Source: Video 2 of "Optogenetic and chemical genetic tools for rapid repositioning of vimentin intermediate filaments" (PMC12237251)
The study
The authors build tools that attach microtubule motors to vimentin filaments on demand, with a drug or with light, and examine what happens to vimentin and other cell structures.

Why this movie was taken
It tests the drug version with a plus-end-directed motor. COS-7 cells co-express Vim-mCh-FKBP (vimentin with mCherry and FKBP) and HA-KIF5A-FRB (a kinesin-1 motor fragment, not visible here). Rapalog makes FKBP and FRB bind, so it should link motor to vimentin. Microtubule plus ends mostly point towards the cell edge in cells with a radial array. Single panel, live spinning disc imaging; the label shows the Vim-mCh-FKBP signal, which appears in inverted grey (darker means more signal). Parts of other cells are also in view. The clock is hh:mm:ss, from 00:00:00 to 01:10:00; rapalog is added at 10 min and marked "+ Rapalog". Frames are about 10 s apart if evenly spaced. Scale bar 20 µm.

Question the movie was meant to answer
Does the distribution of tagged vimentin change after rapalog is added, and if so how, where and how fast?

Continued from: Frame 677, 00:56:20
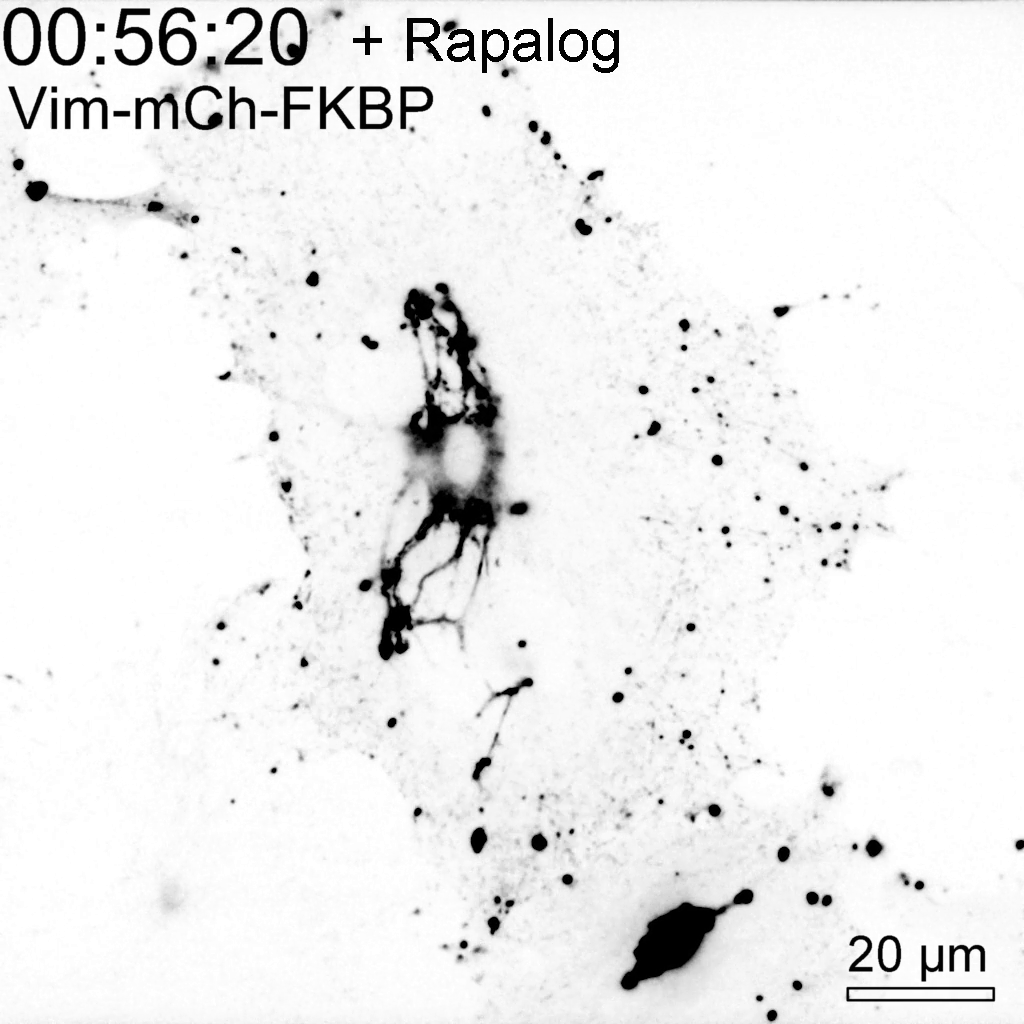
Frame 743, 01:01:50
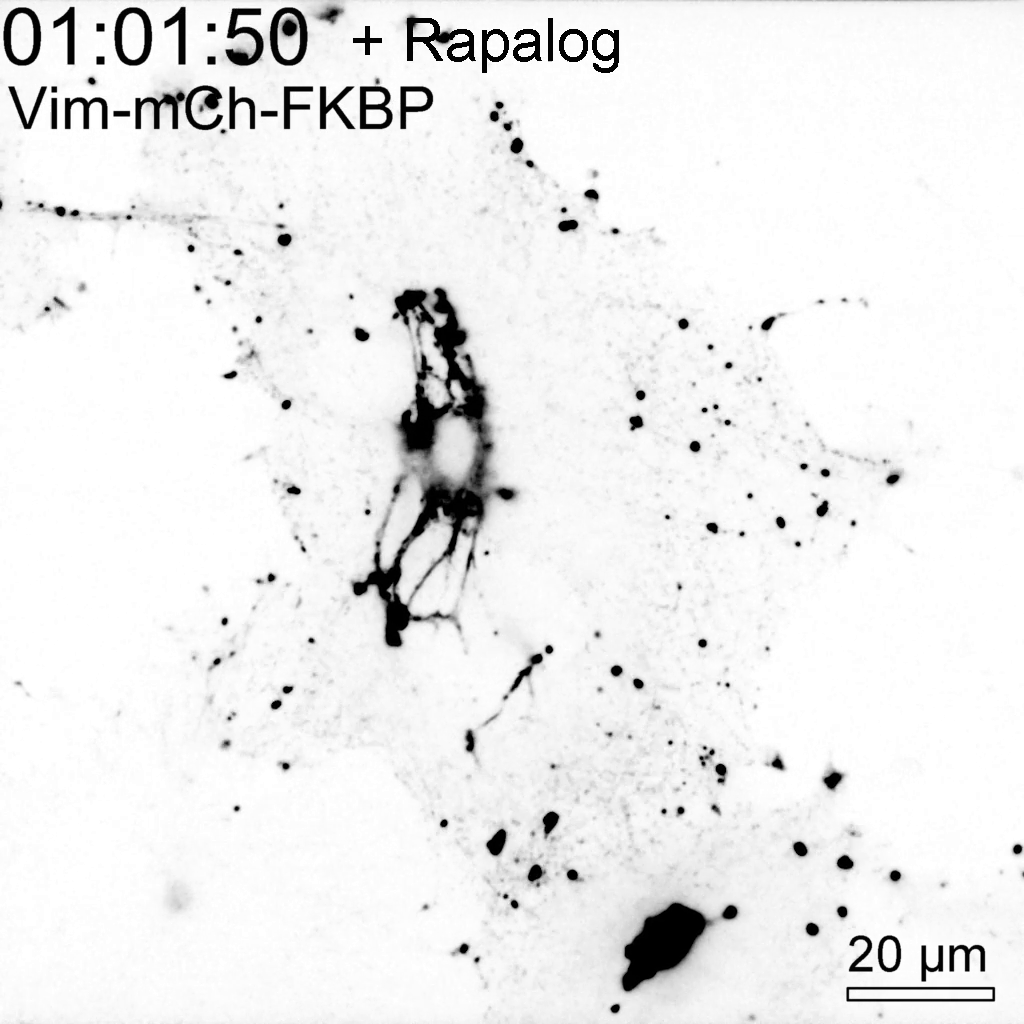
The vimentin core now holds its main architecture while its broken ends compact, so most loosely attached material has probably already been cleared. The node's two knobs merge into one dense body, a formerly separate dot joins its flank, and the bundles to the lower juxtanuclear clump stay continuous. The isolated lower chain folds its side arm into a single straight strand, with a small dot beside its inner end. The neighbour's mass likewise shortens its pointed ends and becomes stouter.

Freed aggregates still move both ways. One in the lower cytoplasm travels steadily about 10 µm inward, at roughly 2 µm/min, and stops beside another. A larger one near the process base moves about 7 µm outward, mostly after 59:00, and the process's terminal aggregate leaves the field. Mixed track polarity, dynein or flow could explain this. Dots toward the side apex become fewer and larger, consistent with continued coalescence.

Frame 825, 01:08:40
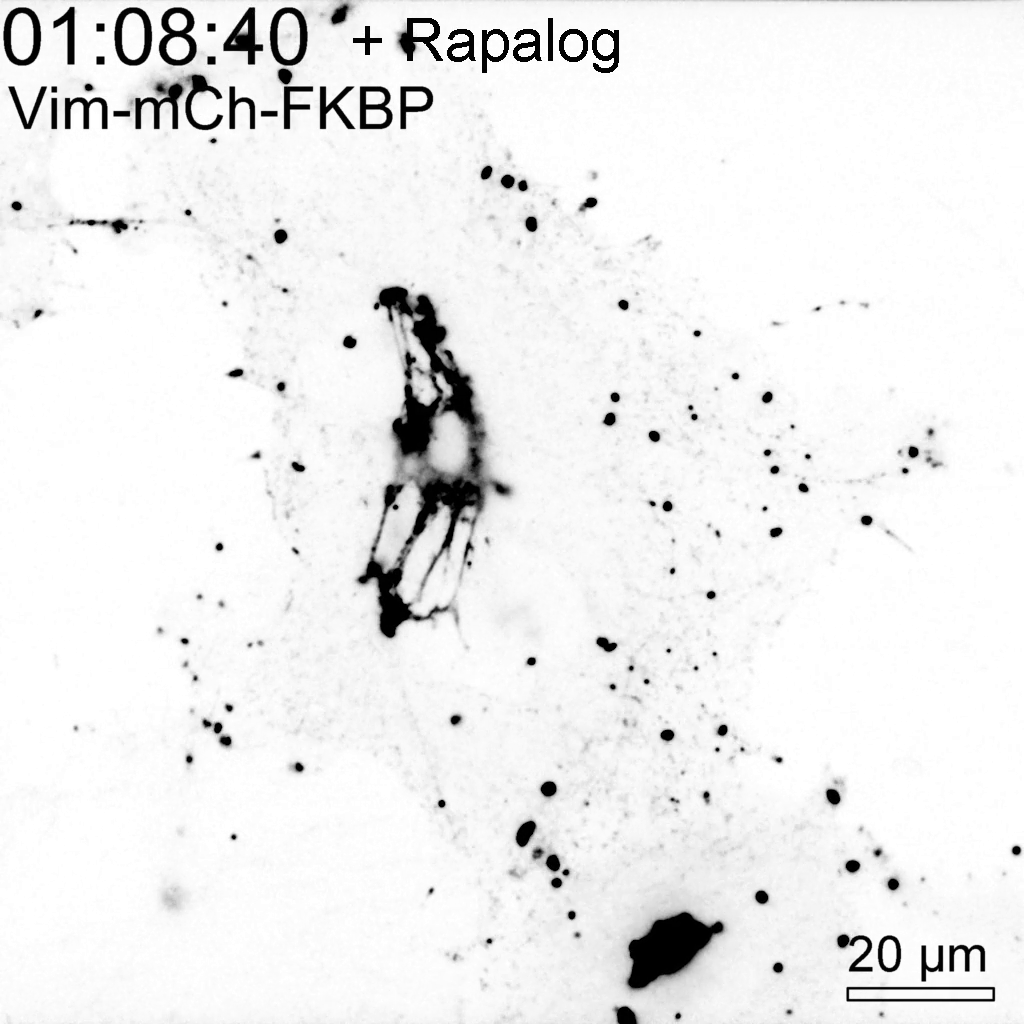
The detached lower vimentin chain now fails. It thins and parts between 01:04:00 and 01:05:20; the outer end then rounds into a dot, while the inner piece narrows and is gone by about 01:07:30, leaving faint haze. The haze lies within a round, vimentin-poor area about 15 µm across, perhaps a nucleus, so the piece may have been drawn over or under it and out of focus, or pulled apart; disassembly is not shown.

A similar pale area, about 12 µm across, lies on the other flank of the core. If both are nuclei, the surviving vimentin is held in the narrow cytoplasm between them.

The anchored core still holds. The node's side knob draws in, the bundles to the lower juxtanuclear clump persist, and the upper ring tilts about 3 µm at its far end without opening. The neighbour's mass again becomes stouter.

Outer aggregates keep coalescing: in the lower cytoplasm, two come together by about 01:04:00. Another, at the margin between the lower and side lobes, moves about 7-8 µm inward, leaving thin strands behind as the faint cytoplasmic signal there recedes. Edge retraction therefore probably carries some aggregates inward, so inward movement alone does not demonstrate dynein transport.

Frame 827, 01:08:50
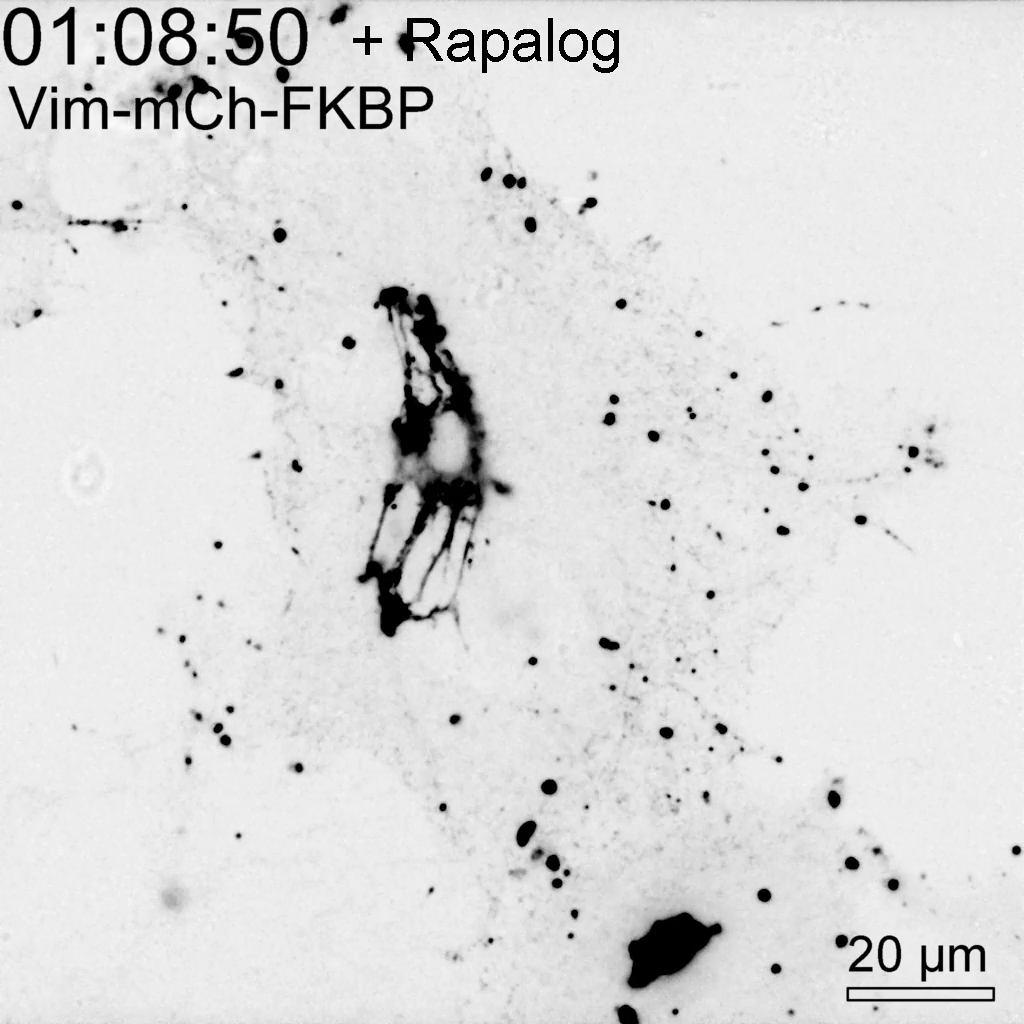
The vimentin system does not visibly reorganise in these 10 s. The core keeps its upper ring, both juxtanuclear clumps, the continuous bundles to the node and the node's side branch, and the neighbour's mass keeps its stout outline. Outer aggregates shift by about 1 µm or less, in mixed directions. Near the side apex, for example, one dot moves slightly outward while another moves slightly inward. No aggregates fuse or break away, so the freed material is jostling rather than streaming toward the edge.

The whole field becomes greyer, but equally so in cell-free areas, which points to stray light or a detection change rather than filaments dissolving into a diffuse vimentin pool.

This stillness, almost an hour after rapalog, fits a network whose loose parts have mostly been cleared into compact bodies, while crosslinks and entanglement probably hold the remaining core. Ten seconds alone cannot show that motor pulling has ended.

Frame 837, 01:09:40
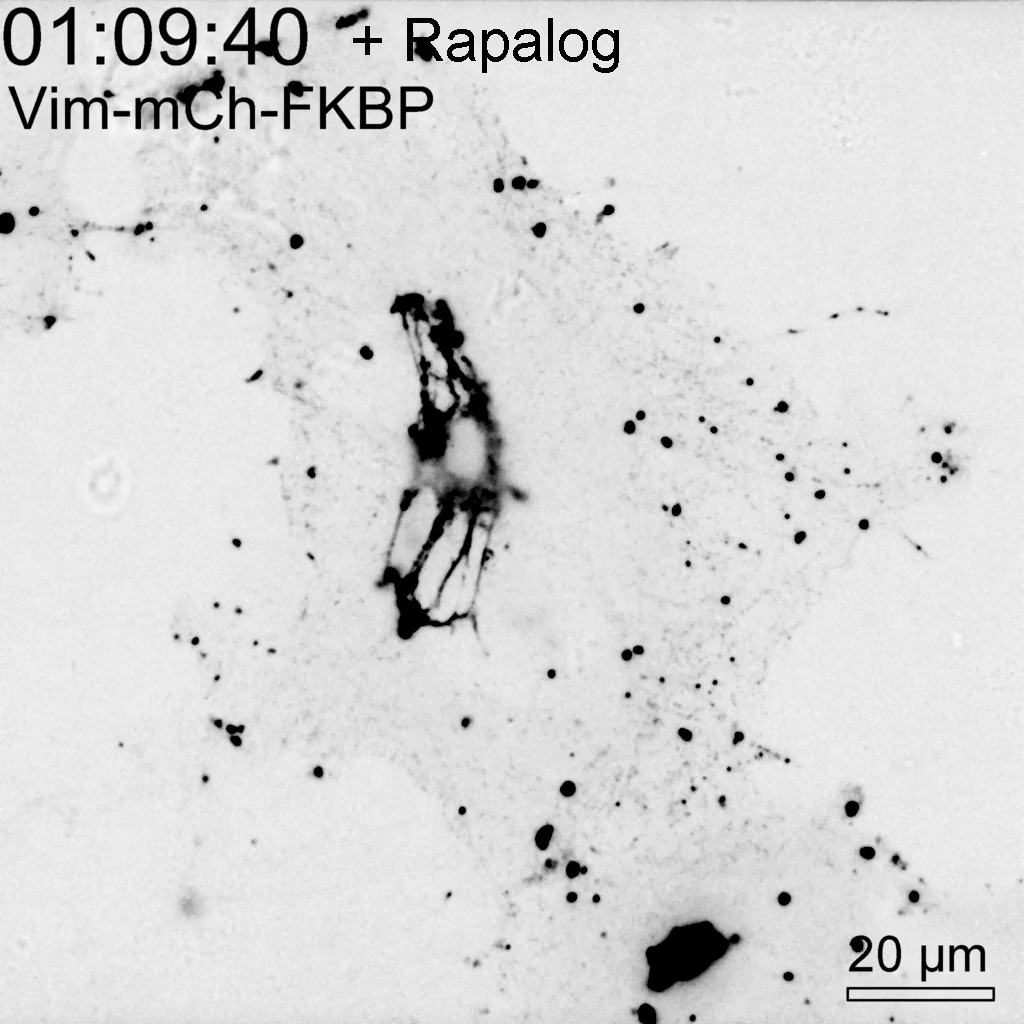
The anchored vimentin core remains stable, so the few changes over these 50 s are confined to freed aggregates. All cells, and the debris in cell-free areas, move together by about 2-3 µm; this is stage drift, not kinesin-driven flow. Relative to that drift, the upper ring, both juxtanuclear clumps and the bundles to the node hold their connections, and the neighbour's mass keeps its shape.

In the lower cytoplasm, a bilobed aggregate resolves into two dots with a narrow gap, starting as early as 01:09:20. Contact between aggregates can therefore be loose and reversible, so some of the coalescence in earlier notes may have been close apposition rather than stable fusion. In the opposite lobe, a small group of dots probably gathers more tightly over 1-2 µm. Such short, uncoordinated movements could reflect opposing motors or simple jostling.

No new material leaves the core, so its crosslinks or entanglement still appear to withstand any recruited kinesin-1.

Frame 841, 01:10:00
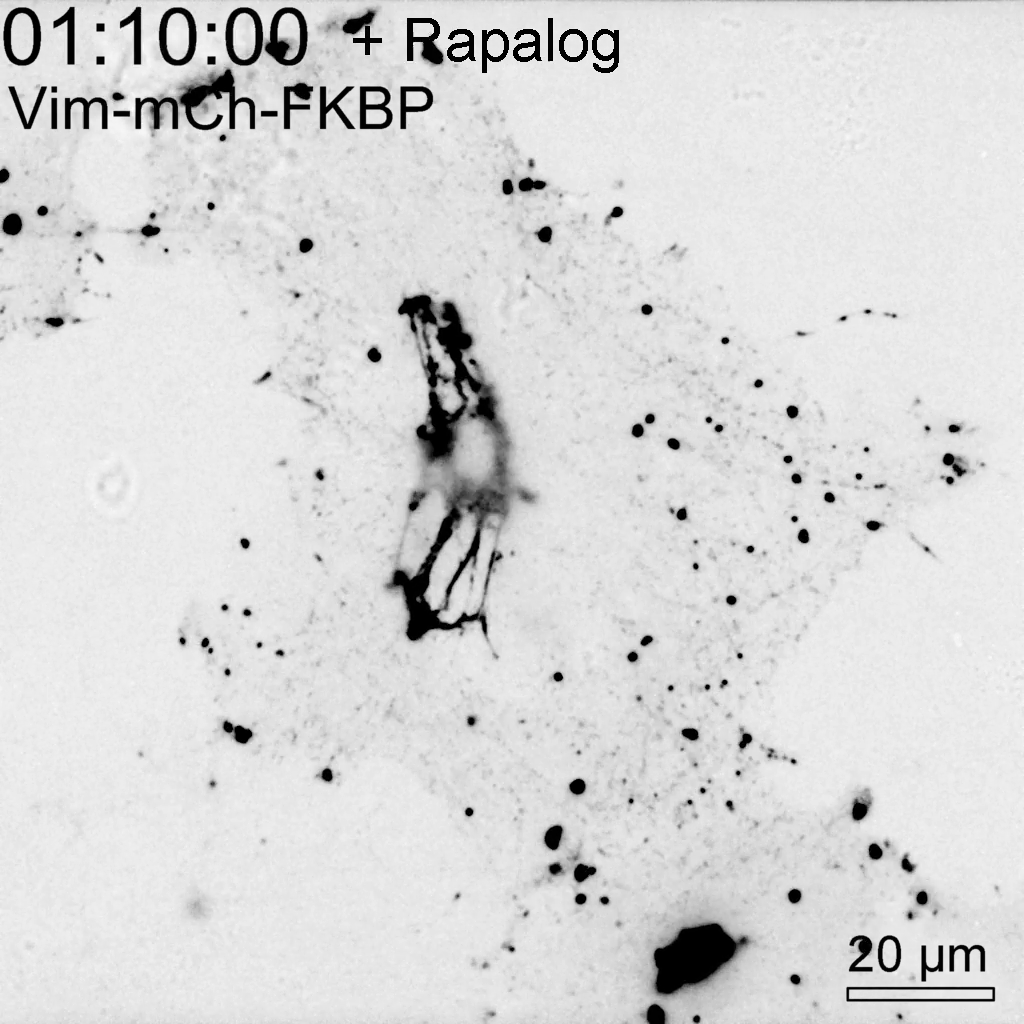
The vimentin core keeps its architecture in these last 20 s: the upper ring, the bundles to the node and the node's side branch stay connected. Juxtanuclear vimentin pales and blurs, mainly in the final 10 s, but fine filaments elsewhere sharpen, so a focus shift is likelier than sudden clearance. All cells also move together by about 1 µm, which is drift.

Only freed aggregates rearrange. In the lower cytoplasm, two neighbouring dots separate from about 1.5 to 3 µm, while a cluster in the opposite lobe closes up further, consistent with loose contacts and uncoordinated forces.

Over the hour, the vimentin distribution did change after rapalog. Loose peripheral filaments began condensing within about 3-4 min, the outer meshwork had thinned strongly by about 16 min, and the inner meshwork cleared mainly over the next 20 min as tethered bundles broke. Toward the side apex, the share of vimentin beyond 40 µm from the core rose from about 11% before rapalog to above 40% in the last quarter-hour before the background change. The outcome is net outward transfer plus a reduced, still central core, not complete transfer to the edge. Recruited kinesin-1 is the probable cause, but without a rapalog-only control, this movie cannot prove it.

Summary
Vimentin forms a network whose spread reflects motor pulling on microtubules against crosslinks and entanglement. Rapalog should shift this balance by linking a kinesin-1 fragment to the tagged filaments. Before rapalog, the central cell's network kept its layout for 10 min, apart from fine remodelling and one side margin drawing in. About 3-4 min after addition (12:40-14:00), wavy peripheral filaments gave way to dense dots. By 26:30 the outer meshwork had thinned strongly, and from then to about 44 min the zone nearer the core emptied while dots and specks filled formerly vimentin-poor outer cytoplasm. From about 28 to 57 min, bundles tethered to the core stretched, thinned and broke, and their stumps shortened, probably by elastic recoil. The last detached chain failed at about 01:04-01:07. Freed aggregates moved both ways, came together and sometimes parted again. A reduced core persisted to 01:10:00. The neighbour's dense mass lost its spokes and became compact. Motor pulling is the probable cause, but motors and microtubules are unseen.

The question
Yes, tagged vimentin redistributes after rapalog, partly outward. Onset in the outer cytoplasm comes within about 4 min (00:09:40 against 00:14:00). Toward the side apex, the share of vimentin beyond 40 µm from the core is about 11% before rapalog, 18% at 26:30, 38% at 43:40 and 42-44% from 56:20, while the zone 10-25 µm out falls from about half to 14%. Bright dots beyond 40 µm rise from none to about 20-30. The densest core saturates the display and focus shifts occur, so these shares are approximate. Clearance is incomplete because a central core remains. The paper's second movie of the same plus-end motor shows similar distant dots and a remaining core. With a minus-end motor and the same drug, filaments also condense from about 4 min but gather centrally, while a faint neighbour keeps its meshwork. Direction therefore follows the motor, although condensation does not. Rapalog in cells lacking the motor would still be the decisive control.

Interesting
1. Vimentin compacts into rounded bodies, and the heavily labelled neighbour's core contracts into a stout mass (00:14:00 to 01:10:00) instead of dispersing. Since dots form with motors of either direction, crowding and entanglement of pulled filaments could produce them, perhaps depending on vimentin or motor level. The compaction is clear; its cause is uncertain. Vary expression, and use electron microscopy and photobleaching to see whether filaments persist and exchange.

2. Aggregates move inward as well as outward. A lower-lobe dot, followed without a gap, ran about 18 µm inward, then 11-12 µm back (43:40-52:20), while several apex-side dots drifted inward together from about 35 min. Edge retraction or flow fits the parallel drift; the reversal fits dynein or mixed track polarity better. The movements are clear; the causes are guesses. Image microtubule polarity and actin alongside, and inhibit dynein.

3. The lasting core surrounds a pale oval, about 6 by 9 µm, and lies between two round vimentin-poor areas about 12 and 15 µm across, clearest from 56:20. The round areas could be two nuclei, with the core caught in organelle-rich cytoplasm between them. Their presence is clear; their identity is a guess. Label DNA, Golgi and centrosome, then deplete plectin to test anchorage.

